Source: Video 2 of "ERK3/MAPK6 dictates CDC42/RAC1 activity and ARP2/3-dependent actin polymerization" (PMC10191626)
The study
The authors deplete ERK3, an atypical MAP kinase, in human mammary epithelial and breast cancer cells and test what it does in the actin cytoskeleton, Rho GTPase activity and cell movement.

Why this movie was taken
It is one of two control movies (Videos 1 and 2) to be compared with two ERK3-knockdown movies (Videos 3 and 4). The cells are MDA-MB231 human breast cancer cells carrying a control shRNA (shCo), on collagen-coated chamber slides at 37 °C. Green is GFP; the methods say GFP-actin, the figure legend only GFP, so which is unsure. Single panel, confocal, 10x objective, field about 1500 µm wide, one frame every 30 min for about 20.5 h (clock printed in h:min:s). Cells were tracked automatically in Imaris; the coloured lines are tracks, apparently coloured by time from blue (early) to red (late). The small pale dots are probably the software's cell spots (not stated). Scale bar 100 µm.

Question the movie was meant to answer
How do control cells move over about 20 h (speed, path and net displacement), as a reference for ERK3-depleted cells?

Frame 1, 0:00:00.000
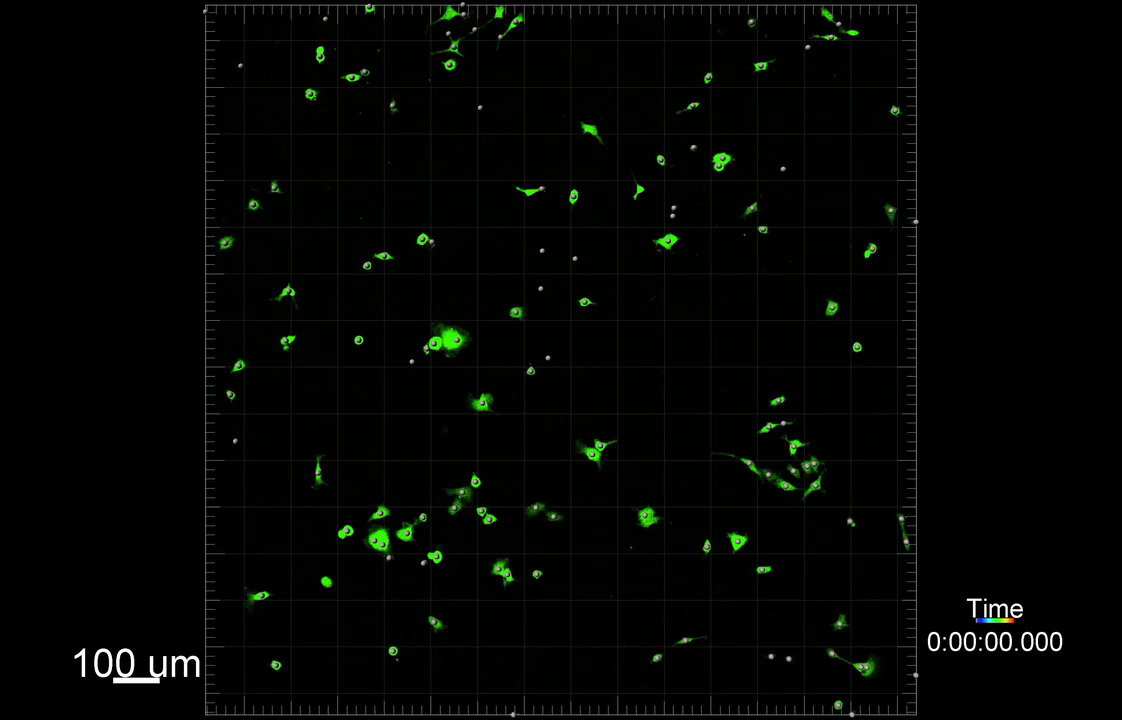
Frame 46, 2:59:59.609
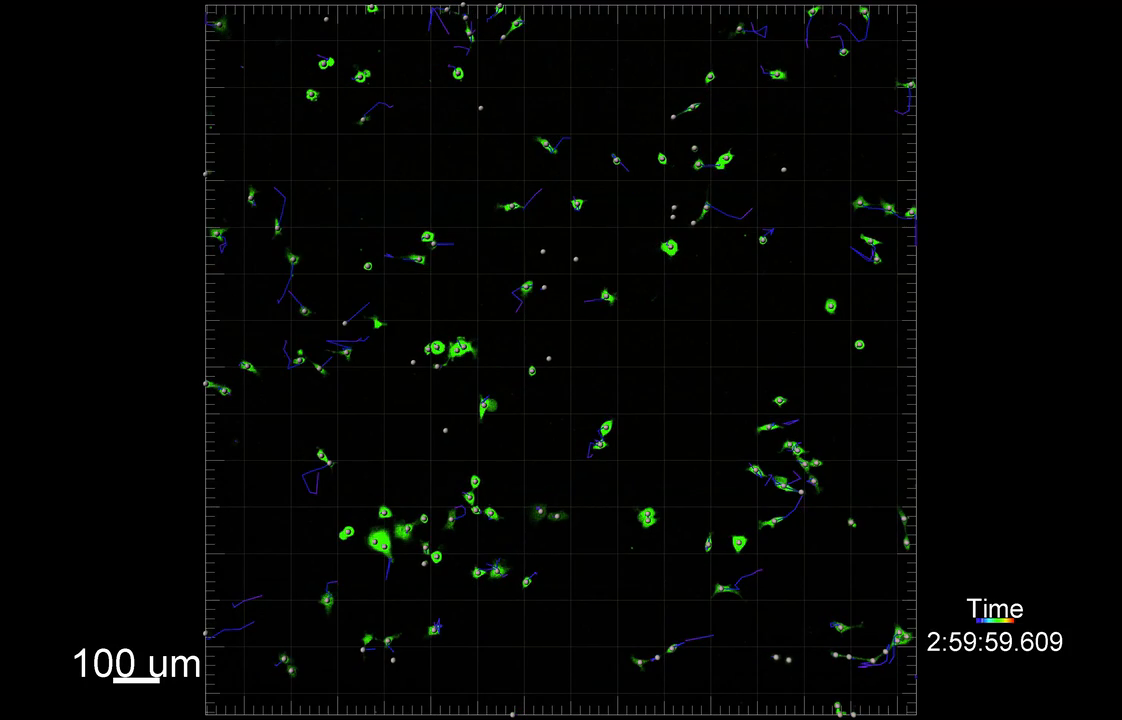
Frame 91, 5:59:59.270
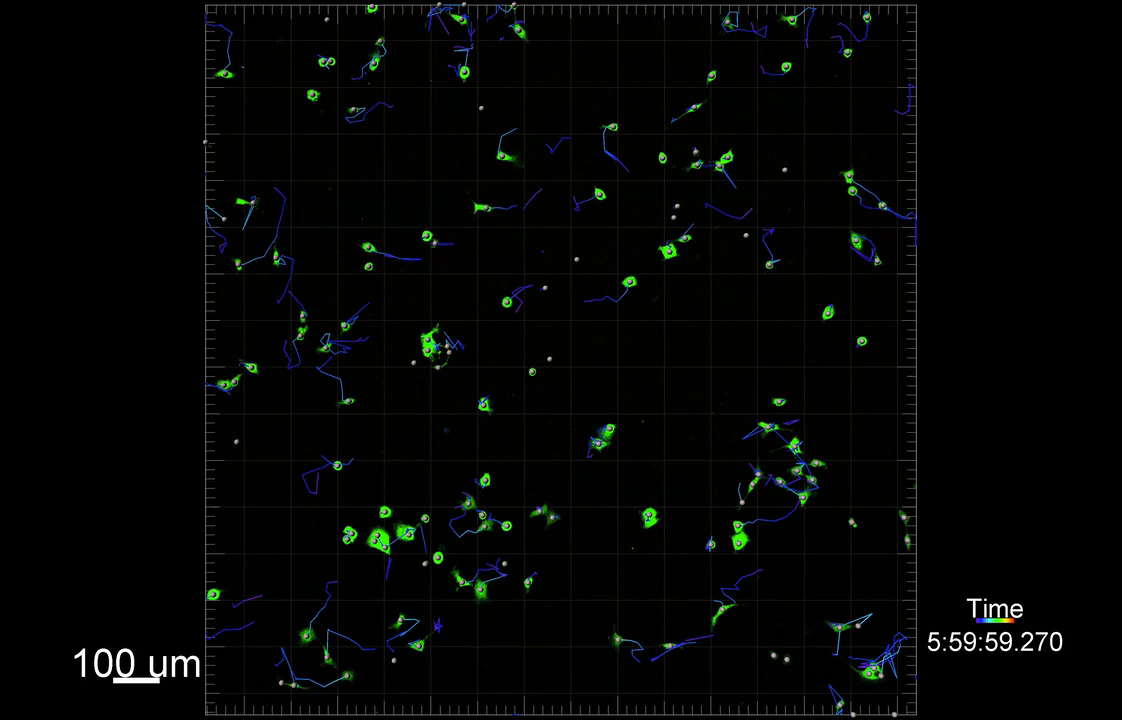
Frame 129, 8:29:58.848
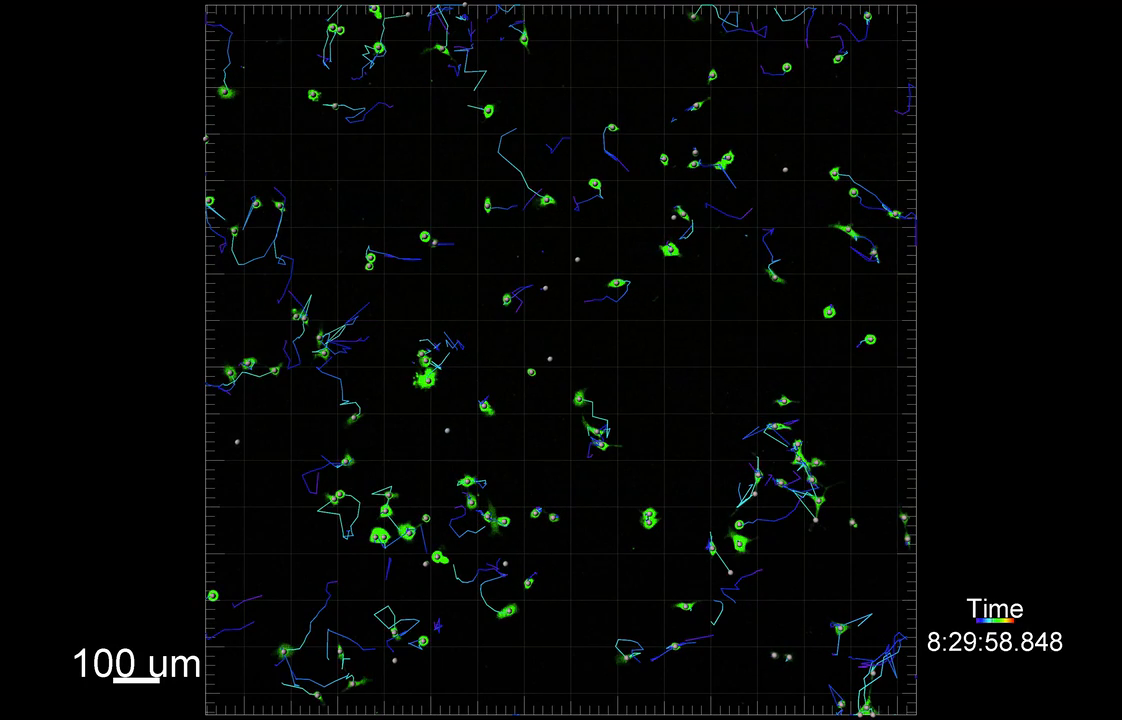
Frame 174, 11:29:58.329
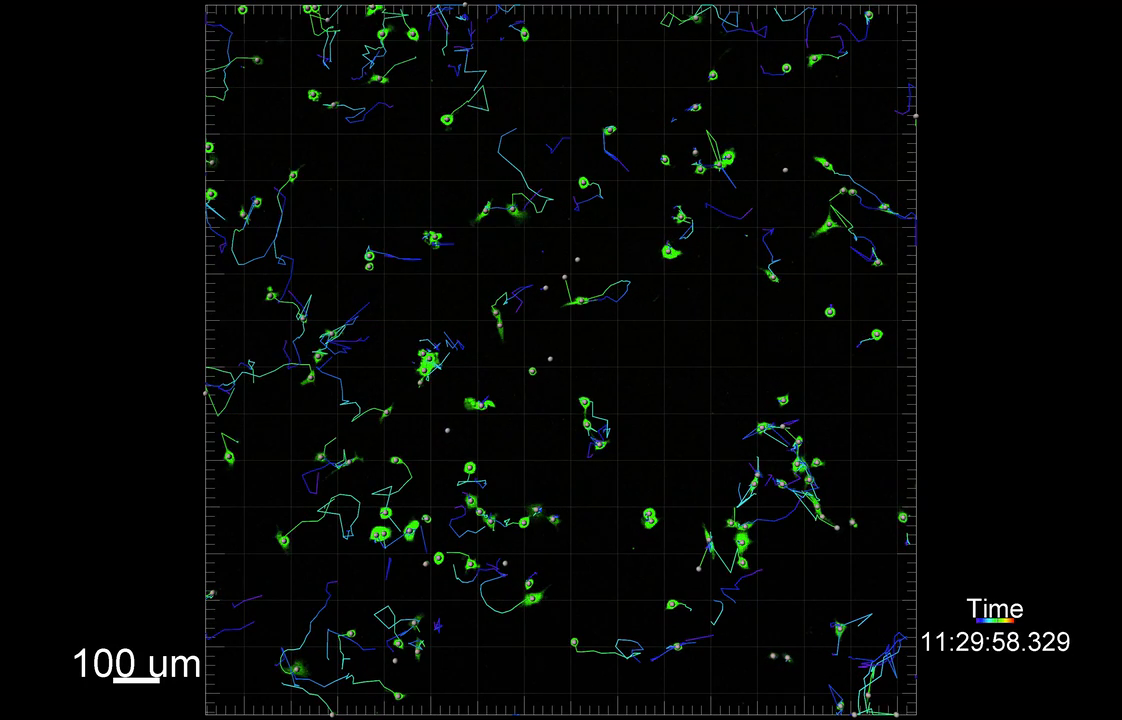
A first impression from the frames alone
A spread bright cell and its round neighbour become one lumpy, many-spotted mass that moves as a unit and reverses. Seen: at 0 h a large spread cell lies beside a separate round one. Between about 3 and 5 h the boundary is lost and a single lobed mass carrying several spots appears. It lengthens around 8:30-11 h, becomes ragged and compact, and drifts back roughly 110 µm by 20:30 without shedding an obvious cell, in a field where other contacts usually come apart. Inference: fusion, engulfment (entosis-like), a multinucleated giant cell that reshapes, or an unusually cohesive group. The track tangle inside it is probably software switching identities. At 10x without a nuclear label these cannot be separated.

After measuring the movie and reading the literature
Apparent cell merger is probably temporary overlap
In the one case seen, a large bright cancer cell seems to merge with its round neighbour, but a clear dark gap opens hours later beside a smaller, dimmer round body that is probably that neighbour, so temporary overlap is likelier than fusion; what happens after a second contact is unknown.

First, what could not be tested: there is no nuclear or membrane label and no z-stack, and only one cluster shows this behaviour. The test of whether the same neighbour comes back is mixed.

The first reader saw a large spread cell and a round neighbour become one mass that moved as a unit and reversed. The starting state and the reversal are real. A lasting merger of everything is not.

At 0 h the large cell touches a round cell, which has a small body on its far side. At 3-3.5 h a dark gap opens, with green about 10 of 255. By 5.5 h it is bridged. This is the moment read as fusion. At 9-10 h a round, ring-shaped body stands clear beside a small body, and the gap is dark again: 25, 13 and 4, at 3 of 3 time points. The lengthened mass of that period is partly three bodies in a line. They touch again at 10.5 h.

Video 1 helps, though not as a repeat. It shares about 57% of the field and shows this same cluster. Its own rendering gives a gap of 28, 11 and 1. It also shows that the spots are not nuclei: the same cell carries one spot there and two here. They are automatic 16 µm whole-cell spots.

Is the body at 9-10 h the original neighbour? Shape, place and partner say yes. Size says caution: it is about 40% smaller in Video 2, smaller still in Video 1, and dimmer. Temporary overlap is my best reading (about 85%). Fusion with a piece shed later, or engulfment and escape, remain possible at about 6% each. Drift is at most 1 px per step.

The reader was right that other contacts usually part. An automatic count, not checked by eye, found 9 of 12 other merge events in this movie splitting within 3 h. This contact lasted about 4-5 h, and the second lasted to the end. That fits an unusually cohesive group, but adhesion itself was not tested.

After 10.5 h I see no separation and no exit. The only small cell nearby is a passer-by. The final bright area, 202-255 px, matches the large cell alone (201-244), not the group (441-469). The neighbour may be hidden, dead, dimmed or taken up; saturation and overlying tracks prevent a decision.

The paper plots only track statistics from this experiment. Two practical points remain: tracks inside such a cluster include software errors, and the two control videos are not independent fields. Whether shared cells were counted twice is unknown.

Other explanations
1. Fusion at the first contact, with the later body a shed piece or a different cell: for, the body is smaller and dimmer; against, round ring shape, place and partner (about 6%). Permanent merger of ALL the bodies is ruled out by the gap.
2. Engulfment then escape in the first contact: for, outline lost for about 3 h, smaller on return, and escape is known (PMC7563411); against, no enclosing vacuole resolved (about 6%).
3. Uptake, death or fusion of the neighbour after 10.5 h: for, no exit seen and the final bright area matches the large cell alone; against, saturation, overlying tracks, one plane, and a neighbour already dim and small (about 20% together; uptake by itself about 6%).
4. Large cell already multinucleated: it is a size outlier (median object about 270 µm²; the large cell about 1,200 µm² at a stricter threshold); no nuclear label, cannot tell.
5. Drift or splicing: steps of at most 1 px over 0-10 h, regular frame blocks, Video 1 agrees; rejected. Bleaching was not measured separately and could contribute to dimming.

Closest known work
Nearest opened: PMC7563411 (passages read), a review of entosis: an inner cell may survive and escape. Same: a cell vanishes against another and may come back. Differs: there the cell-in-cell structure is defined; here it is not resolved.
PMC6406489 (passages read): MDA-MB-231 fusing with mesenchymal stroma/stem-like cells, rare (under 0.5% of tumour cells in vivo), proven by double label. Differs: other partner, labelled.
PMC10191626 (source, opened): same cells treated as tracked points.
PMC5505699 (keyword look only): mitotic entosis; no MDA-MB-231 passage found.
PMC8198754, PMC4690326, PMC11354328, PMC13106940 (abstracts only): stroma-cell fusion, giant MDA-MB-231 cells, tracker identity switching.
Left as new: nothing biological established; only the unlabelled, unresolved second contact.

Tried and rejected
Segmentation with spot filling and opening: overlays broke the bodies apart; not used. Level-100 areas after about 14.5 h: swollen by track lines (up to 1738 px); not used. A stricter colour rule falls from 389 to 71-157 px in Video 2 and from 328 to 87-149 in Video 1 (0 h to 18.5-20.5 h), in the same direction, but it loses pixels under tracks. Cell counts from spots: differ between videos. A small cell at 17.5-18 h that might have been shed was traced to a passer-by from the right. My earlier statement that early fusion was excluded at under 3% was too strong and is withdrawn, because the returning body is smaller and dimmer.

